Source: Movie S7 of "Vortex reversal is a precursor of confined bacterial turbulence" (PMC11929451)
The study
The authors confine dense suspensions of swimming Bacillus subtilis (strain 1085) in 30 µm deep cylindrical wells in PDMS, vary the well radius in small steps, and compare the collective motion with simulations and theory.

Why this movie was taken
It is one of a set showing the flow in single wells of different radii. One well is seen from above (inverted microscope, 10x objective, filmed at 50 fps). No fluorescent marker is mentioned. Green arrows are local bacterial velocity measured by particle image velocimetry; red and blue show local vorticity (rotation) of opposite signs. Arrows outside the well edge partly reflect smoothing. Printed clock 0 to 149.80 s. Scale bar 20 µm.

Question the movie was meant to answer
How is the collective flow organised in a well of this size, and does it change over about 150 s?

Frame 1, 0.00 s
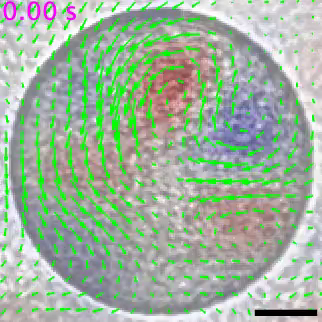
The system is a crowd of swimming *Bacillus subtilis* shut in a shallow cylindrical well. Each rod-shaped cell is driven by a bundle of rotating flagella and pushes fluid out fore and aft. At high density, collisions and these flows align neighbours, so cells move in streams far larger than one body. In unconfined suspensions, such streams break into transient vortices, known as bacterial turbulence. A curved wall guides cells along itself, and in sufficiently small wells it can hold the whole population in one steady vortex. The experiment asks how that order is lost as the well grows. Here the scale bar gives a radius of about 49 µm, closest to the 48.8 µm well that the study lists as its four-vortex state.

At the start, the bacteria are not sharing one rotation. A counterclockwise vortex occupies the upper well and feeds a fast stream down the left wall. A clockwise vortex turns about 25-30 µm away, near the right wall, with a weaker counterclockwise swirl below it. Between these two, cells stream inward from the wall. Near the centre, where this jet meets the left-hand stream, net motion is small, which probably reflects opposing flows rather than idle cells. One frame cannot show whether this pattern is persistent, periodic or turbulent.

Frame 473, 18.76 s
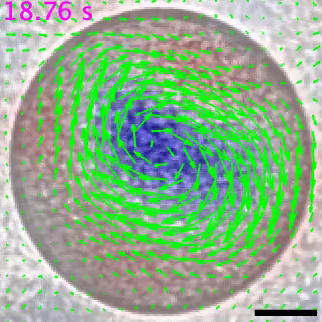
The bacterial crowd keeps reorganising between one dominant vortex and several competing ones, and the dominant rotation does not keep its sense. By about 3 s the cells are turning in four neighbouring swirls of alternating sense, and again at 5.3 s after a brief opposing pair. A counterclockwise vortex leads at 6 s, a clockwise one at 9.5 s, and from about 10.4 to 13 s one counterclockwise vortex holds most of the well. By 14 s it has broken into two or three counterclockwise swirls around a growing clockwise one. Opposing pairs of changing layout follow; after 16 s the clockwise partner on the left outlasts its neighbours, and by 18.76 s a strong, elongated clockwise vortex holds most of the well. The opposite vorticity around its rim need not mean separate swirls; it fits streams slowing toward the wall.

The curved wall can evidently gather the population into one circulation here, but not keep it stable. Cells probably reorient as bending streams and side vortices grow and replace the main one, rather than each cell reversing its motor. The study's simulations break such reversals down into a few interacting flow modes, though the flow here was not separated that way. The turnovers come at uneven intervals.

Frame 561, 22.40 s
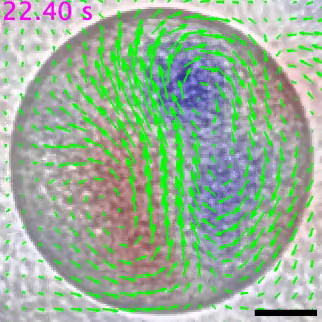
The bacteria twice lose their single circulation in under 4 s, yet clockwise rotation stays dominant, so breaking up need not mean reversing. By 19.60 s the large clockwise vortex has shrunk toward the upper left and a small counterclockwise swirl has formed at the bottom. At 20.16 s two weaker clockwise swirls flank that counterclockwise one. The clockwise regions then join into one elongated vortex, which spans most of the well by 21.28 s. It stretches and splits again, and by 22.40 s cells stream up through the middle in a jet, with a long clockwise circulation to the right and a weaker counterclockwise one to the left.

Such changes within about half a second fit collective realignment. Rear-propelled swimmers generate stresses that make aligned streams bend, probably feeding the opposing swirl, while the wall returns the flow and helps restore one circulation. The final pair could precede a reversal, but the 20.16 s state led back to clockwise rotation.

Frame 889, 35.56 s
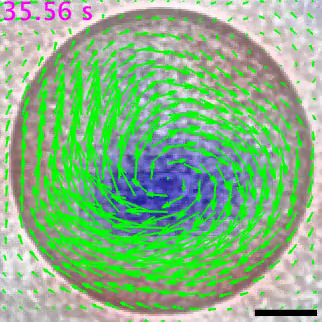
The bacteria do reverse their shared rotation, then lose and rebuild it. The pair at 22.40 s gave way to a broad counterclockwise vortex by 24.64 s, but by 26.88 s an elongated clockwise swirl held the middle, with counterclockwise ones at its sides. At 28.84 s much of the lower well had little net flow, probably because neighbouring cells' motions cancelled rather than because they stopped swimming.

Recovery comes in repeated stretches and mergers. A clockwise vortex fills the middle by about 30 s, then divides: at 31.08 s two clockwise swirls face each other across the well, with weaker counterclockwise regions at the two sides. This four-vortex state lasts only about half a second before the clockwise pair rejoins, by 31.64 s. From 32.5 s inward-bending streams indent and divide the vortex again, but a stream along the left keeps its two lobes in one circulation. The lobes close on each other as the counterclockwise patch between them is squeezed out, and by 35.56 s one fast, off-centre clockwise vortex fills the well. Merging of like-signed swirls probably aligns more cells, so their propulsion adds up and net flow strengthens without faster individual swimming. The reversals seen so far show no clear regular rhythm.

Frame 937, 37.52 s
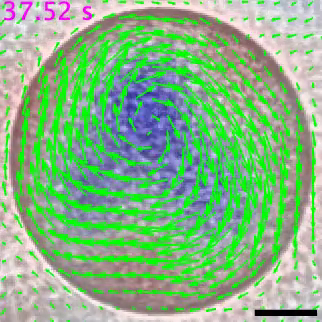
The bacteria keep their single clockwise rotation through these two seconds, so the wall-bound vortex can last well beyond the half-second in which earlier states rearranged. What moves is its centre. At 35.56 s the cells circle a point just below the middle of the well, with the strongest streams on the left and bottom and weak flow at the upper right. By 36.12 s the flow is more even all round the well, and by 36.68 s cells stream strongly down the right side. Swimming cells probably carry aligned neighbours and their flow around the wall, evening out the circulation.

The core shifts briefly rightward, weakens and spreads by 37.24 s, then tightens at the upper left by 37.52 s, about 18 µm from where it began. Vorticity also trails toward the lower right. The drifting, stretching core probably reflects bending disturbances superimposed on the main rotation. These could lead to another split, but no opposing swirl has formed yet.

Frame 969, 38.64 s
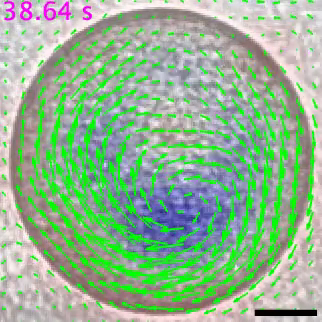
The bacteria keep one clockwise circulation, but its core crosses the well by a handover between two regions of the same rotation. At 37.80 s cells still circle tightly in the upper part of the well while the trailing vorticity toward the lower right strengthens. By 38.08 s the upper core has faded, leaving slow net flow around the middle, and the lower-right region dominates. That core then shifts along the bottom, and by 38.64 s it lies about 30 µm from its place at 37.52 s.

Cells now stream fastest between the core and the lower wall, while net flow near the top weakens, probably because alignment there is poorer. The stretching that could have preceded a split ended with clockwise rotation re-forming, and no opposing swirl grew inside it. An off-centre disturbance riding on the main vortex, perhaps carried around with it, would explain this. The core is again below the middle, as at 35.56 s, but one return does not establish a regular orbit.

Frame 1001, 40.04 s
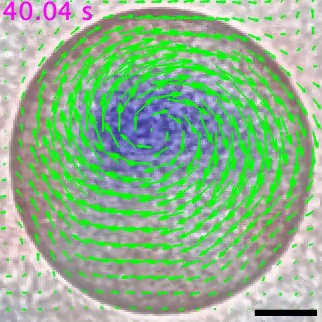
The bacteria keep their clockwise rotation while its core goes round the well in the same sense, from below the middle, past the left, to above the middle, some 27 µm away in 1.4 s. By 39.20 s vorticity forms a crescent along the left and bottom; its lower part then weakens, and by 40.04 s the core is compact again at the top.

The fastest streams run between the core and the nearest wall, moving from the bottom to the left and then the top. Weak net flow shifts oppositely, from the top through the right to the bottom, probably as alignment and cell speeds add up less well there.

The core was also in the upper left at 37.52 s, so it has made roughly one circuit in 2.5 s. This strengthens the idea of an off-centre disturbance travelling around the main vortex. The circulating cells may carry it, or it may propagate by successive realignment; the flow map cannot separate these. The rotation tolerates this wobble without an opposing swirl inside.

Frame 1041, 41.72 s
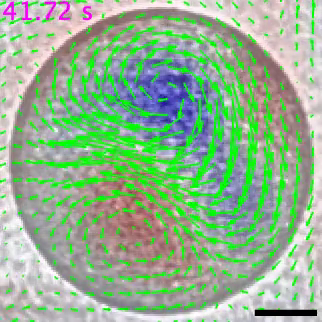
The bacteria lose their single circulation, and the split starts where it was weakest. At 40.04 s net flow was slow along the bottom and lower right; by 40.32 s a faint counterclockwise swirl appears there. The returning stream lifts off the lower wall and arches over it. Flow weakens around 40.9 s, then both swirls strengthen, and by 41.44 s a fast stream crosses the middle toward the left wall, between clockwise cells above and counterclockwise cells below.

The wobble therefore limits the vortex's stability: it was tolerated for one circuit, not indefinitely. Poorly aligned cells in the slow pocket are probably turned by shear from the detached stream, while active stresses deepen its bend and the wall closes the loop.

The new swirl drifts along the bottom to the lower left, in the clockwise sense of the earlier disturbance, and probably grew from it. By 41.72 s it is broader and weaker while the clockwise core tightens at the top, so reversal is not assured.

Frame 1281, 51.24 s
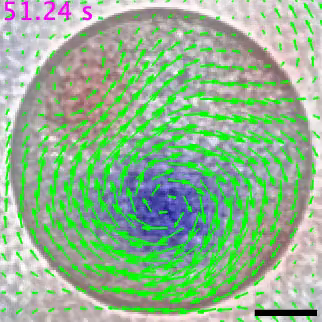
The bacteria spend most of these 9.5 s sharing the well between competing vortices, then rebuild a dominant clockwise circulation. The counterclockwise swirl did not fade after 41.72 s. It held the left beside a clockwise vortex on the right, then strengthened, and at about 44.5 s a strong counterclockwise vortex turns most of the lower and left well, with clockwise cells squeezed toward the right wall and a fast jet running up between them. For roughly 1.5 s the well's net rotation is therefore counterclockwise, though it never holds the whole well. By 46.48 s a strong clockwise vortex sits right of centre beside weaker swirls of both senses. From 47.6 to 49.0 s two clockwise swirls flank counterclockwise flow, and at 49.56 s an opposing pair is back.

By 51.24 s cells circle clockwise around a core about 14 µm below the centre, with only a weak counterclockwise swirl left near the upper-left wall. Bending of aligned streams probably keeps regenerating opposing swirls, while the wall and merging of like-signed swirls favour one rotation. Because net rotation turned counterclockwise in between, this return does not prove that cells kept a memory of their earlier direction.

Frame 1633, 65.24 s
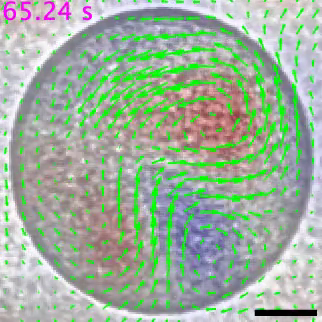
The bacteria spend most of these 14 s in multi-vortex states, and each rotation sense leads only for a second or two. The clockwise vortex first shares the well with a counterclockwise one above it, which by 52.4-52.9 s holds most of the well. By 53.48 s this has become two counterclockwise swirls under one stream along the top, while the lower half has little net flow. Clockwise cells regain the middle at about 56-57 s, four alternating swirls share the well at 58.24 s, and a counterclockwise vortex leads on the left at 59.1 s. Flow is weak and patchy at 60.48 s. A broad clockwise vortex at 63.00 s gives way within about a second to a counterclockwise one on the right, at 64.1-64.7 s.

By 65.24 s one winding stream links three swirls: cells run up from the bottom wall, turn right near the centre, then follow the right wall up and over the top. Neighbouring swirl cores lie about 27-35 µm apart, so this well has room for several. Opposing swirls share the jet between them like meshed gears, which probably helps them coexist. Active bending likely sets that spacing, and the wall alone cannot hold one vortex.

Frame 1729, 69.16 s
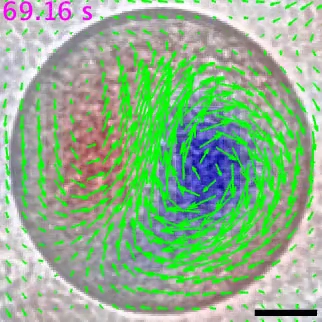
The bacteria briefly pool into one counterclockwise vortex, lose it within a second, and then build a stronger clockwise one. By 65.80 s the two counterclockwise regions have given way to a single core left of centre whose flow spans most of the well, probably by merging; clockwise cells keep only weak patches by the right wall. It is as short-lived as the counterclockwise leads before it.

By 66.64 s that vortex has split into upper and lower parts, with clockwise cells turning between them on the right. Four swirls alternate at 67.20 s. The lower counterclockwise swirl then fades as the clockwise one shifts down the right side, and by 69.16 s it dominates, its core about 16 µm right of centre.

A weaker counterclockwise partner remains on the left, sharing a fast upward jet. Better alignment along this shared stream probably strengthens both flows. The layout resembles those at 22.40 and 44.80 s, so certain vortex arrangements recur without a proven rhythm.

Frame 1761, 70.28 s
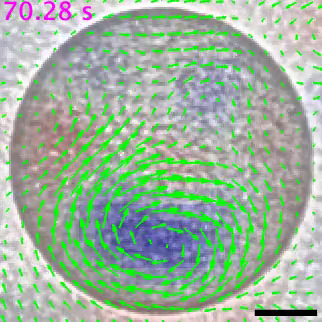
The bacteria drop the counterclockwise half of their vortex pair and keep a single, weaker clockwise circulation, now in the lower well. The clockwise core, strongest on the right at 69.16 s, already had a faint extension toward the lower left. That extension strengthens by 69.44 s, and by 70.00 s it holds the core. By 70.28 s cells circle about 26 µm below the centre, some 30 µm from the earlier core. This repeats the handover seen before 38.64 s, again in the clockwise sense.

Meanwhile the shared jet tilts into a diagonal stream and pushes the counterclockwise swirl toward the upper-left wall, where it stops closing on itself. The stream's upper end then collapses within about 0.3 s, leaving two faint clockwise patches and slow net flow above the centre. Bending and loss of alignment probably caused this, since a crowd-wide stop in swimming would not spare the lower vortex. That poorly ordered upper region could seed another opposing swirl, but none is clear yet.

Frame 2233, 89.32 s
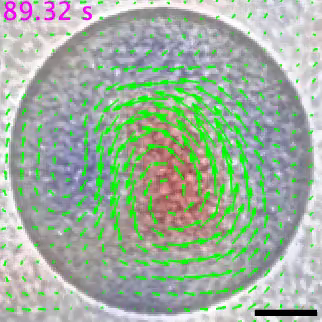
The bacteria swap their dominant rotation every few seconds, and by 89.32 s it is counterclockwise. The poorly ordered upper region first fills with clockwise flow at 70.84 s, and counterclockwise swirls close at the top and left by 71.96 s. A large clockwise vortex then pairs with a counterclockwise one on the left across a fast upward jet (about 74-75 s), and flow almost collapses at 75.88 s. The strongest swirl is counterclockwise, at the lower left, at 76.72 s; four swirls alternate at 77.56 s, yet at 79.80 s a strong clockwise vortex holds the upper well. Another opposing pair shares an upward jet at 82.88 s.

The last handover is quick. At 86.24 s two clockwise swirls flank a counterclockwise one, but that middle swirl fades within about 0.6 s and a clockwise vortex holds the lower left and centre until 88.2 s. A new counterclockwise region grows in from the bottom and by 89.04 s has pushed clockwise cells to the upper left. By 89.32 s its core lies about 10 µm from the centre and its fastest streams run well inside the wall, while near the left wall cells circulate weakly the other way. A central vortex need not be wall-driven: neighbouring cells' alignment probably sustains it, while shear at its edge could feed opposing swirls.

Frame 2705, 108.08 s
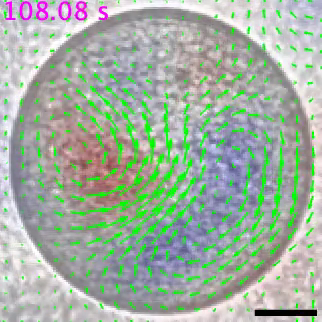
The bacteria gather into one counterclockwise vortex, lose it, turn clockwise, and end as an opposing pair. The counterclockwise circulation is first stretched between clockwise swirls, and at 92.40 s lies diagonally across the well; it then tightens, and until about 94.5 s one vigorous counterclockwise vortex fills most of the well. It parts into two lobes, and by 95.48 s counterclockwise cells remain mainly at the bottom and, weakly, at the upper right, with clockwise flow between. Stretching probably lets bending streams divide a large vortex, as before.

Two clockwise swirls face a counterclockwise one on the right at 98.84 s. They link through the middle, and at 101.08 s a single clockwise vortex holds almost the whole well: a full reversal about 7 s after counterclockwise rotation filled it. It stretches upright and stays dominant, flanked by weak counterclockwise regions, until about 104 s. By 105.00 s one swirl of each sense shares a fast jet toward the right wall. This pair breaks into several weak swirls at about 106 s before another pair forms, so it did not simply turn. At 108.08 s the jet runs from the lower left up through the middle and fans out near the top, where net flow is weak. The upward jet recalls 22.40, 44.80, 69.16 and 82.88 s, but its other headings show that the well does not lock the pair in one orientation.

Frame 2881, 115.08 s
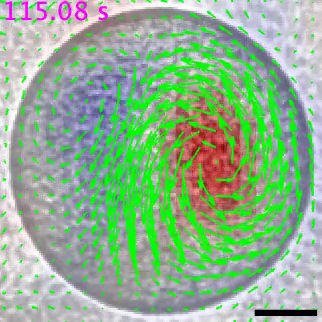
The bacteria replace their opposing pair with a dominant counterclockwise circulation by merging swirls of like rotation. At 109.20-109.48 s four swirls alternate, with the two counterclockwise ones diagonally opposite. They link through the middle by about 110 s, squeezing clockwise cells toward the walls, and form one elongated vortex spanning most of the well by 110.88-111.72 s. This mirrors the clockwise merger at 31 s, so either sense can win this way.

The vortex then moves off-centre toward the bottom. A clockwise swirl grows at the upper left and for a moment, at about 113.4 s, matches it in strength, but weakens again as counterclockwise flow intensifies, its core about 17 µm right of centre at 115.08 s. The two share a fast downward jet, nearly the mirror image of 69.16 s, as expected if the well itself has no preferred handedness. Stronger flow probably reflects better alignment rather than faster individual swimming. The core's shift from the bottom to the right matches its own rotation sense, like the earlier wobble, but it happens as the bottom lobe joins a second one at the upper right, so it is partly a handover rather than a simple orbit.

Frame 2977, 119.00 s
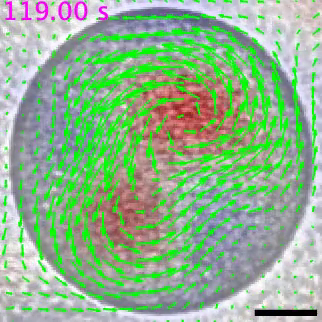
The bacteria keep their counterclockwise circulation for almost 4 s, though it wobbles, weakens and finally stretches into two lobes. By 116.48 s the core has moved from the right to the upper well, while the clockwise partner appears first at the lower left, then at the bottom. The pair has thus turned roughly a quarter circle counterclockwise in 1.4 s, strengthening the suggested link between core travel and rotation sense. The orbit does not continue: by 117.04 s a strong core lies near the centre, and clockwise flow retreats to the left side.

Around 117.88 s cells stream straight down the left, leaving the lower right slow. That stream then curves along the bottom, and by 119.00 s a second core sits about 39 µm from the first, inside one shared circulation. Cells leave the wall before the lower right and cut diagonally upward; the clockwise vorticity there is probably shear against the slow pocket, not yet a closed swirl. A similar detachment preceded the split at 41 s, but the outcome here is open.

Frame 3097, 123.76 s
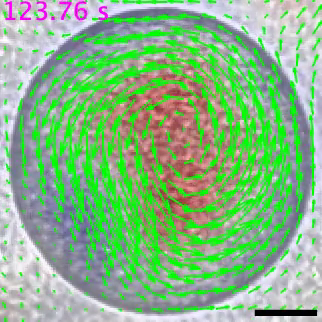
The bacteria lose their single counterclockwise circulation and rebuild it within 5 s, so a strong opposing swirl need not bring a reversal. At 119.84 s the lower-left lobe has faded and cells circle mainly in the upper well. The vortex then stretches downward, and by 121.52 s it has broken into an upper swirl and a weak lower one, with clockwise cells between them on the left. The slow lower-right pocket did not seed the split after all: the opposing swirl closes on the opposite side.

That clockwise swirl tightens and shifts about 10 µm down the left side by 122.36 s, while the counterclockwise regions link along the right by 122.92 s. By 123.76 s one vigorous counterclockwise vortex spans most of the well, its core about 9 µm from the centre. Clockwise vorticity persists at the lower left, but as shear beside slow flow, not a closed swirl. Merging probably aligned cells into a broad downward stream that overran the smaller swirl.

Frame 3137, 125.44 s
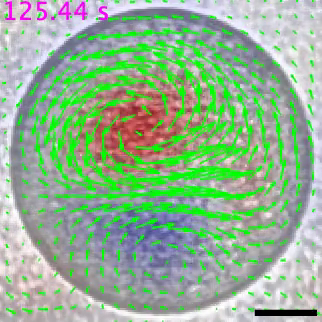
The bacteria again lose their single counterclockwise circulation. Its elongated core first turns counterclockwise, then tightens near the centre by 124.60-124.88 s, so the compact, well-ordered state gave little protection. Within the next 0.3 s the stream down the left side leaves the wall and crosses diagonally toward the lower right, and clockwise vorticity strengthens in the slow lower-left region, where shear persisted at 123.76 s. By 125.44 s a fast rightward jet separates counterclockwise cells above from a clockwise swirl below, their cores about 37 µm apart; its return flow along the bottom wall is still weak.

This nearly mirrors the split at 41 s: the returning stream detaches, and the opposing swirl drifts along the wall in the main vortex's sense, here some 14 µm from the lower left to the bottom. Shear from the detached stream probably turns poorly aligned cells, while active bending amplifies the curve. A reversal need not follow, since the upper vortex remains stronger.

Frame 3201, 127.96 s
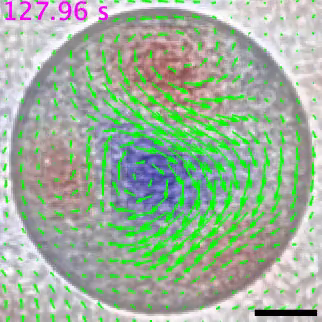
The bacteria reverse their dominant rotation in 2.5 s by splitting the stronger vortex, then joining its weaker opponents. By 126.00 s the upper counterclockwise vortex has shrunk toward the left, leaving a separate counterclockwise swirl on the right, and cells there stream inward from the wall. By 126.28 s this stream meets the rightward jet near the centre, both turn aside, and four swirls alternate.

By 126.84 s the two clockwise regions connect through the middle, parting the counterclockwise pair. The right-hand one is then squeezed against the wall, and by 127.96 s a strong clockwise vortex turns about 8 µm from the centre. Counterclockwise cells still circle at the top and weakly at the left; the lower-right vorticity is now only shear.

The upper vortex's greater strength at 125.44 s gave no protection. Active bending probably broke its stream, and cells in the linked clockwise regions then aligned into one circulation, the mirror image of the 109-112 s merger.

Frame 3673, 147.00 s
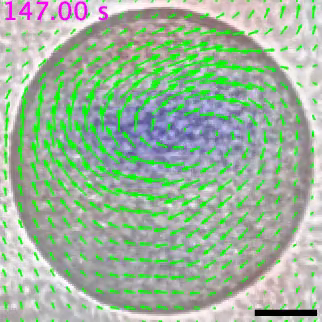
The bacteria keep clockwise rotation for most of this interval, lose it to a short counterclockwise takeover, and rebuild it into one of the movie's most complete single vortices. At 131.04 s clockwise rotation spans the well, but its core has two lobes and the stream on the right cuts diagonally inward, nearly the mirror image of 119.00 s. It tightens and lasts until about 133 s. By 134.40 s four swirls alternate, with the clockwise pair at top and bottom, and these rejoin by 135.2 s.

Two clockwise cores share one circulation at 137.48 s. A counterclockwise swirl then grows in the slow space between them, and from about 138 to 140 s it holds the middle with clockwise cells pressed to the sides. By 140.56 s it sits at the upper right and clockwise flow takes over again below it. At 143.64 s two clockwise regions lie beside the weakened opponent; they merge within about half a second. At 147.00 s cells circle clockwise almost everywhere, around an elongated core about 10 µm above the centre, with no closed opposing swirl.

Flow remains vigorous, so the changes probably reflect continuing collective instability, not failing motility. In PDMS wells, oxygen diffusing through the walls could help sustain swimming. Earlier vortices broke up, so this one need not be a final steady state.

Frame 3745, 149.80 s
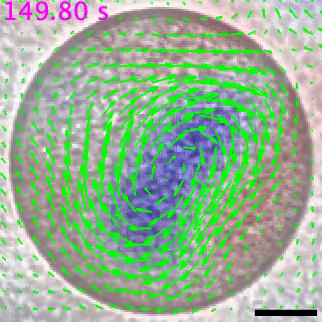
The bacteria lose their near-complete clockwise vortex within a second, then rebuild it without reversing. The core stretches across the upper well by 147.28 s and splits by 147.84 s, with a patch of counterclockwise vorticity between its parts. At 148.40 s two clockwise cores face each other inside one circulation along the wall, leaving slow net flow in the middle. The left core tightens and lies at the top by 149.24 s, with a second clockwise swirl at the lower left. By 149.80 s the two have probably merged into one fast, diagonal vortex about 6 µm from the centre, with shear beside slow flow at the lower right.

Bending probably split the vortex, while the shared wall flow kept both parts turning alike until their cells realigned.

Over 150 s, cells in this well can form one vortex of either sense but not keep it. They alternate between single, paired and four-vortex states, with no clear rhythm in these samples.

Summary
Dense *Bacillus subtilis* in this shallow well swim by rotating flagella. Collisions and flows align neighbours into streams: the curved wall tends to gather these into one circulation, while active stresses probably bend and split them.

The crowd started with unequal swirls of both senses (0.00 s), then switched repeatedly. Counterclockwise rotation held most of the well at 10-13 s. Clockwise rotation filled it by 35.56 s and lasted about 5 s, its core wandering around the well, until an opposing swirl formed from 40.32 s. Multi-vortex states dominated much of 42-90 s, with an opposing pair sharing a fast jet at 69.16 s. Counterclockwise flow filled the well at 92.4-94.5 s, clockwise flow at 101.08 s. Net rotation was then counterclockwise for most of 108-128 s, through several splits, before giving way to clockwise by 127.96 s. A counterclockwise takeover at 138-140 s was undone, and the movie ended with an elongated clockwise vortex at 149.80 s.

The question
The flow has no fixed organisation. In this well of about 49 µm radius, cells alternate between one dominant vortex of either sense (38.64, 119.00, 149.80 s), opposing pairs (69.16 s) and four alternating swirls (31.08, 109.20, 126.28 s). The four-swirl layout that gives this well size its name in the study is brief here, usually a second or less. The flow changes throughout, sometimes within half a second, but its strength shows no steady trend over 150 s.

Reversals are not regularly periodic. At 0.28 s steps net rotation changes sense about thirty times, after runs of under a second to about 20 s, and no dominant period stands out. Companion movies place this well in a series: over the same 150 s, a well of about 45 µm never reversed, one of about 47 µm held each sense much longer, and one of 49.5 µm lost its rotation sense faster than this one. With one well of each size, the exact thresholds stay open.

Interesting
1. A single vortex's core can travel in its own rotation sense: roughly one clockwise circuit from 37.52 to 40.04 s, including a jump across the well, and a counterclockwise quarter turn from 115.08 to 116.48 s. When one off-centre vortex dominated, about three quarters of its angular steps went that way. This could be an off-centre mode carried around by the flow. Moderately sure. Test: compare the core's angular speed with that of tracked labelled cells.

2. One circulation often re-forms when diagonally opposite like-signed swirls link through the middle (31, 109-111, 126-128 s). Which pair links may decide the next direction. Fairly sure of the sequence, unsure of its predictive value. Test: measure the strength of each pair before many mergers.

3. Splits at 41 and 125 s followed a stream leaving the wall beside a slow pocket, but at 119-121 s the opposing swirl closed on the opposite side, and at 137.8 s one grew between two like-signed cores. Wall detachment may be a trigger or only a symptom. Unsure. Test: vary wall shape, and image labelled cells at several depths to check whether slow net flow means disorder or idle cells.

